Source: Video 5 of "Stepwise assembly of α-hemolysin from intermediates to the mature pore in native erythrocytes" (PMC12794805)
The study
The authors add purified recombinant α-hemolysin, a small pore-forming toxin, to washed rabbit red blood cells (and, in other experiments, to the human cell line HL-60). They follow the cells by light and electron microscopy and study the toxin's structure on native membranes by cryo-EM.

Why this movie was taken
It belongs to a set of movies (Videos 4 to 6) made to look more closely at the shape and plasma membrane of single red blood cells after toxin is added, following a time-lapse of a wider population. The view is one small greyscale panel, with cells dark on a grey background. It looks like transmitted light (the paper mentions bright-field imaging of toxin-treated red cells), but the mode is not stated for this file, and no colour marker is visible. The toxin dose for this movie, the frame interval and the scale are not given, and no clock or scale bar is printed. Many frames are repeats: about 367 of 1100 are distinct.

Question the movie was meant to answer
What happens, if anything, to the shape and outline of red blood cells after the toxin is added, and when in the movie?

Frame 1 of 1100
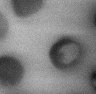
The red cells near the middle of the view still hold their haemoglobin and have smooth, unbroken outlines, so none shows obvious lysis. A rabbit red cell has no nucleus: it is a bag of concentrated haemoglobin enclosed by a plasma membrane, which a spectrin-actin skeleton supports from beneath. Excess membrane area lets it form a flexible biconcave disc, and ion pumps working against a low cation leak hold its volume steady.

α-Hemolysin attacks that balance. From other work, monomers bind the membrane, aided by the receptor ADAM10, and assemble into heptamers whose β-barrel, under 1.5 nm wide (PMC6024578), passes ions and small solutes but not haemoglobin. Trapped haemoglobin then draws in water, and the cell can swell to a sphere and burst. Early potassium loss could instead shrink or spiculate it. The movie can test which shape path these cells take.

The central cell has a thick dark rim, heavier on one side, around a paler centre, which fits a tilted disc or a shallow cup with less haemoglobin in the light path there. The upper and lower-left neighbours look more evenly dark, perhaps because they are rounder or differently oriented. A cell cut off at the left edge is clearly paler; it could have lost pigment, but uneven lighting there could also pale it. Nothing here shows whether toxin has already bound, so this is a starting point, not a proven untreated state.

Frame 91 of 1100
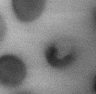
The central red cell has tipped or bent into a cup rather than lysed. Its closed haemoglobin-rich rim becomes a crescent: the rim is still complete at about frame 20, open on one side by about frame 31, and open from then on. The densest part shrinks in its short direction by about a third while keeping its length. The thickest part also moves around the cell, from the upper left at first to the lower right near frame 31, then mostly back to the left. A tilting cup or a bending disc would move haemoglobin in and out of the light path this way, and the pale side may partly be out of focus.

A pore too narrow for haemoglobin would not empty one side of a cell, because haemoglobin diffuses freely inside. The dark crescent therefore argues that much of the pigment is still enclosed. The cell shows no clear rounding into a sphere and no spicules. Passive rolling alone could explain this view. Toxin-driven cupping is also plausible: in the study's population movie, cell outlines start round and later include many cups and folded forms.

The upper neighbour changes too. It starts with a blunt corner on its lower edge, which is smoothing into a rounder profile; turning or slight filling could do this. The lower-left cell stays dark and smooth.

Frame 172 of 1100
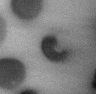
The central red cell has settled into a compact, strongly curved form, most likely a deep cup or folded disc now seen nearly in profile. The faint far side of its rim, still traceable at frame 105, fades by about frame 145. Meanwhile the crescent becomes thicker and more evenly dark, its convex edge sharpens, and the hollow shrinks to a small notch. Because the opening keeps facing roughly the same way, simple rolling becomes a little less likely as the whole explanation. A further slow tilt, with a focus shift, could still contribute.

The dense pigment shows that the cell has kept much of its haemoglobin, and the persisting notch means it has not swollen to a sphere. Toxin pores could promote bending by disturbing ion balance or the membrane's leaflets, but this is a guess.

The upper neighbour has lost its blunt corner and now shows a smooth, rounded edge at unchanged width and darkness, which fits turning or the early rounding of a filling cell. The lower-left one is flatter along its top, perhaps through turning or mild deformation.

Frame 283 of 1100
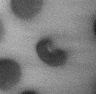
The central red cell is still cupped, but its body is filling out, which could be early swelling or a slow turn toward a broader face. Most of the change comes after about frame 209: the lower lobe thickens and rounds, the upper arm becomes thinner and paler, and the hollow narrows to an off-centre slot between them. The silhouette is larger and slightly less dark than at frame 172, as expected if similar haemoglobin is spread over more projected area.

Water drawn in through toxin-disturbed ion balance would inflate a cup in this way, but the uneven arms suggest rotation or unequal bending contributes. The surviving hollow shows that the cell has not become a sphere, and its pigment argues against lysis.

The lower-left neighbour loses its flattened top and becomes rounder, so its earlier flattening was not lasting; turning or swelling could explain this. No cell shows spicules or visible membrane shedding.

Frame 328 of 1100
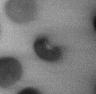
The upper neighbour is probably starting to lose haemoglobin. Its absorbance is constant until about frame 280, begins to fall by about frame 290, and is more than a third lower by frame 328. Its visible width barely changes and the lower-left cell stays dark, so neither spreading nor a general brightness change easily explains the loss. α-Hemolysin pores are too narrow for haemoglobin, so a leak would need larger membrane openings, for example after osmotic strain; the cell's earlier rounding would fit swelling before lysis. A thinner profile from turning, or a focus shift, could also make it paler, so lysis is not yet established.

The pale cell at the left edge leaves view by about frame 303 without a measurable fade of its own.

The central cell remains cupped but becomes more compact and somewhat darker. Its bulky lower lobe slims, its upper arm thickens and darkens, and the hollow persists as a small pale pocket between more even arms. This reversal weakens my earlier suggestion of early swelling: rotation or continued bending fits better. Potassium and water loss could also shrink the cell and concentrate its pigment, but a projected outline cannot establish volume. It shows no spicules or visible membrane shedding.

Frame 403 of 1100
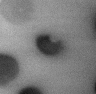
The upper neighbour is now very probably lysing: it has lost about three-quarters of its original absorbance while keeping its broad, rounded outline, as a membrane ghost would after haemoglobin escapes. Half is gone by about frame 357, and each further stretch removes less, so the loss slows roughly in proportion to the pigment left. That pattern fits diffusion out through openings that stay open. The lower-left and central cells stay dark, and a small bright spot inside the fading cell stays distinct, so defocus alone is unlikely. α-Hemolysin's own channel should retain haemoglobin, so the likely route is secondary membrane damage from osmotic swelling. With no clock, the pace cannot tell small openings from one wider hole.

The central cell is still intact and pigment-rich, and it is compacting from a crescent into a bean shape. Its pale pocket opens early into a V-shaped notch, which is shallower by frame 403, while the body becomes shorter. A cup closing towards a sphere could do this, as could rotation. Neighbouring cells are clearly responding out of step, perhaps because they differ in bound toxin or osmotic reserve.

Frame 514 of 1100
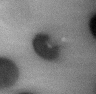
The upper neighbour's lysis is nearly complete. Its shade keeps fading ever more slowly, and by frame 514 only about an eighth of its original absorbance remains, as a faint disc. The lower-left cell stays dark, as expected if haemoglobin has escaped from one cell and left a low-contrast ghost. Single frames barely show the ghost's outline, so whether it is intact is unknown.

The central cell remains a pigment-rich cup and reopens rather than closing. Its notch deepens by frame 421, and the body lengthens into a thick crescent around a small pale pocket, so my suggestion that it was closing towards a sphere now looks wrong. It is slightly paler and larger in outline, which fits rotation, spreading or mild swelling; a small pigment loss is possible but unproven.

A small bright, round body comes into view outside the cup's mouth at about frame 485, is brightest near frame 495, and dims at a slightly greater distance by frame 514. A clear gap separates it from the dark body throughout. It could be a haemoglobin-poor vesicle shed from the toxin-damaged membrane, but no budding or stalk is visible, so a particle drifting through focus is equally possible.

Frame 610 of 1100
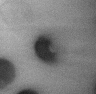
The central red cell still holds its haemoglobin and its cup shape, now probably tilted closer to profile. It stays a broad crescent until about frame 562. Its body then darkens with almost no change in overall size, the lower arm tapers, and the pale pocket opens into a shallow side notch. Similar pigment stacked along a longer light path would do this. Potassium and water loss could also concentrate it, but the unchanged size gives no sign of shrinkage, and the blurred open side favours tilt with some defocus. The mild swelling I suggested at frame 514 has less support; no lysis or spicules are visible.

The lysed upper neighbour leaves a ghost. From about frame 560 a thin, faint rim can be followed around part of its former outline, at about the size of the cell before it faded, while the shade inside falls to under a tenth of its original absorbance. The membrane has therefore not broken into scattered pieces: the cell has emptied while its envelope persists.

The bright body is gone by about frame 525, so it was not held beside the cell, but this does not tell a shed vesicle from a drifting particle. The right-hand neighbour stays very dark as it slips out of view by frame 610, so its disappearance is movement, not lysis. The lower-left cell also shifts outward but keeps its pigment.

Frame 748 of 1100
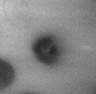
The central red cell is probably turning its cup mouth towards the viewer while its rim curls around the hollow. The side notch narrows by frame 633, and from frame 656 the lower arm ends in a dark knob that hooks round the opening. The cell broadens into a paler, nearly round form by frames 679–702, then becomes smaller and darker again by frame 748. The knob is now denser, and only a thin pale cleft separates it from the upper arm.

The knob is probably a thick or overlapping rim fold, where light crosses more haemoglobin. Rotation alone could produce much of this, but the knob's growing density suggests that the rim may also be folding inward. The remaining pocket argues against a full sphere, and the retained pigment against lysis; the softer edge at the end is partly defocus.

The lower-left cell keeps its pigment, and the bottom neighbour drifts out of view still dark. A faint bright body appears well away from the cell from about frame 725, with no visible link to its membrane.

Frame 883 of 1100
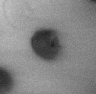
The central red cell's hollow is closing over or turning out of view, because the pale pocket blurs into the surrounding pigment by frames 771–793. The body then becomes more evenly dark, and by frames 861–883 it has a broad, smooth curve interrupted only by a small cleft near the former mouth. It is about a tenth larger than at frame 748 but no bigger than in its broad form near frame 690, and its outline is no closer to a circle. Water entry could make a cup shallower this way, but swelling toward a sphere should also round the outline. Turning its closed back toward the viewer, or the mouth narrowing as its lips come together, fits at least as well.

The dark knob shrinks to a small spot beside the cleft, probably a remaining fold or pit. This weakens my earlier suggestion that the rim was steadily folding inward. The even pigment argues against lysis, and no spicules appear.

The lower-left cell drifts outward still dark, and the ghost's thin rim remains faintly visible. A bright body is visible again at frames 815–838, without any link to the cell.

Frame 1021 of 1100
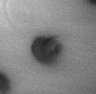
The central red cell is folding at its mouth rather than rounding into a sphere. Its upper edge flattens and a pointed lip stands out beside the cleft from about frame 901, with a slight concavity behind it by frame 1021. A membrane stretched by swelling could hardly hold such a corner, so the cell probably still has slack.

The dark spot moves out toward the rim and by frame 1021 has become a short ridge, separated from the upper fold by a paler groove. These are probably two lips of the cup's mouth, brought into view by turning, further bending or both. The single point continues into the upper fold, so it resembles a rim edge more than a crenation spicule. It could also be the start of a membrane protrusion: in the study's two companion close-up movies, toxin-treated cells that begin as rings with a pale centre also darken to a narrow groove and then put out a lip or point beside it.

The cell still holds its haemoglobin, as does the lower-left neighbour drifting outward. The ghost of the upper neighbour keeps its thin rim. A faint bright body passes at frame 998, again unattached.

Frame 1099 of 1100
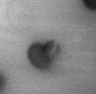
The central red cell is folding more sharply at its mouth and ends the movie deformed but unlysed. The pointed lip is thin and drawn out until about frame 1059. It then broadens into a wedge-shaped flap, while the shallow concavity behind it deepens into a notch with a dense crease at its base. This supports a rim fold or an early protrusion of slack membrane, and argues further against a swollen sphere or a crenation spicule.

The groove lengthens into a narrow pale slit, and the opposite lip becomes a paler lobe, probably a thinner layer of haemoglobin, though partly defocused. Turning may reveal some of this, but the deepening notch in the outline suggests real bending as well. Toxin-disturbed ion balance or membrane leaflets could drive it; the movie cannot show which.

The main body keeps its pigment: the absorbance summed over the whole cell is about what it was at frame 1, so it shows no net haemoglobin loss, although that sum also shifts with tilt and focus. A very dark neighbour moves farther in at the upper right as the lower-left cell drifts out. The upper neighbour, still outlined by a thin ghost rim, remains the only probable lysis seen.

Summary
Red cells keep their shape through a spectrin-supported membrane with spare area and through controlled ion balance. From other work, α-hemolysin heptamers, under 1.5 nm wide (PMC6024578), pass ions and small solutes but retain haemoglobin, so swelling, shrinkage or secondary rupture can follow.

The central cell begins as a ring-like tilted disc or shallow cup (frame 1). Its rim opens on one side by frame 31, and it becomes a deep crescent by frames 172–283. It alternately compacts and broadens through frame 610, then grows by about half in outline by frame 690 as its rim curls around the hollow (656–748). The hollow closes to a small cleft by 861–883, a lip appears from about 901, and by 1099 it has a wedge-shaped flap, a notch and a narrow slit. Its summed absorbance at the end matches the start, so it has not lysed.

The upper neighbour rounds up over about the first 170 frames, then begins to pale near frame 290. Half its absorbance is gone by about 357, three-quarters by about 403 and seven-eighths by 514. From about frame 560 a thin ghost rim of about the original size marks its place to the end. The lower-left cell stays dark as it drifts outward. A paler cell at the left edge leaves view by about frame 303. Tilting and defocus contribute to some apparent shape changes.

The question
The movie answers partly. The central cell passes from ring (frame 1) to crescent (283, 514), hooked or nearly closed cup (748), and sharply folded body (1099). The late notch and flap are the strongest evidence of real bending within this movie; earlier changes could be largely rotation. It never clearly becomes a sphere, forms crenation spicules or lyses. The upper neighbour instead rounds, empties of haemoglobin from about frame 290 with little change in visible width, and leaves a ghost.

The companion movies make toxin-driven bending more likely. In the population movie (Video 3), mostly round outlines give way to many cups and folded forms. In Videos 4 and 6, ring-like cells also darken to a narrow groove and then put out a lip, lobe or point. But none of the listed red-cell movies is an untreated control, and this one has no marked toxin addition, dose or clock, so it cannot prove the cause, and times are frame numbers only.

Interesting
1. The upper neighbour fades without visible bursting, and the loss slows roughly exponentially, as if haemoglobin diffuses out through lasting openings. I am confident of pigment loss, because a ghost rim remains and a neighbour in Video 6 fades in a similar way, but not of the route or rate. Electroporated red cells empty in about 1.5 s (PMC10097772); a calibrated clock would allow that comparison. Graded fluorescent dextrans, a membrane dye and osmotic protectants of different sizes could test the route.

2. The central cell cups and folds rather than crenating, and keeps a sharp lip late on. It probably retains slack membrane; leaflet imbalance, skeletal damage or volume loss might drive folding. The lip could be the start of a protrusion like the one in Video 6. Confidence is moderate for bending and low for mechanism. Fast three-dimensional membrane imaging, with untreated cells and a toxin mutant that binds without forming pores, would separate bending from rotation and pore effects.

3. One cell fades while nearby cells stay dark. Cells may differ in bound toxin, ADAM10, age or osmotic reserve. The difference looks real, but few cells are visible and several leave view. Labelled toxin with single-cell tracking, then age-sorted cells, could test which factor predicts lysis.

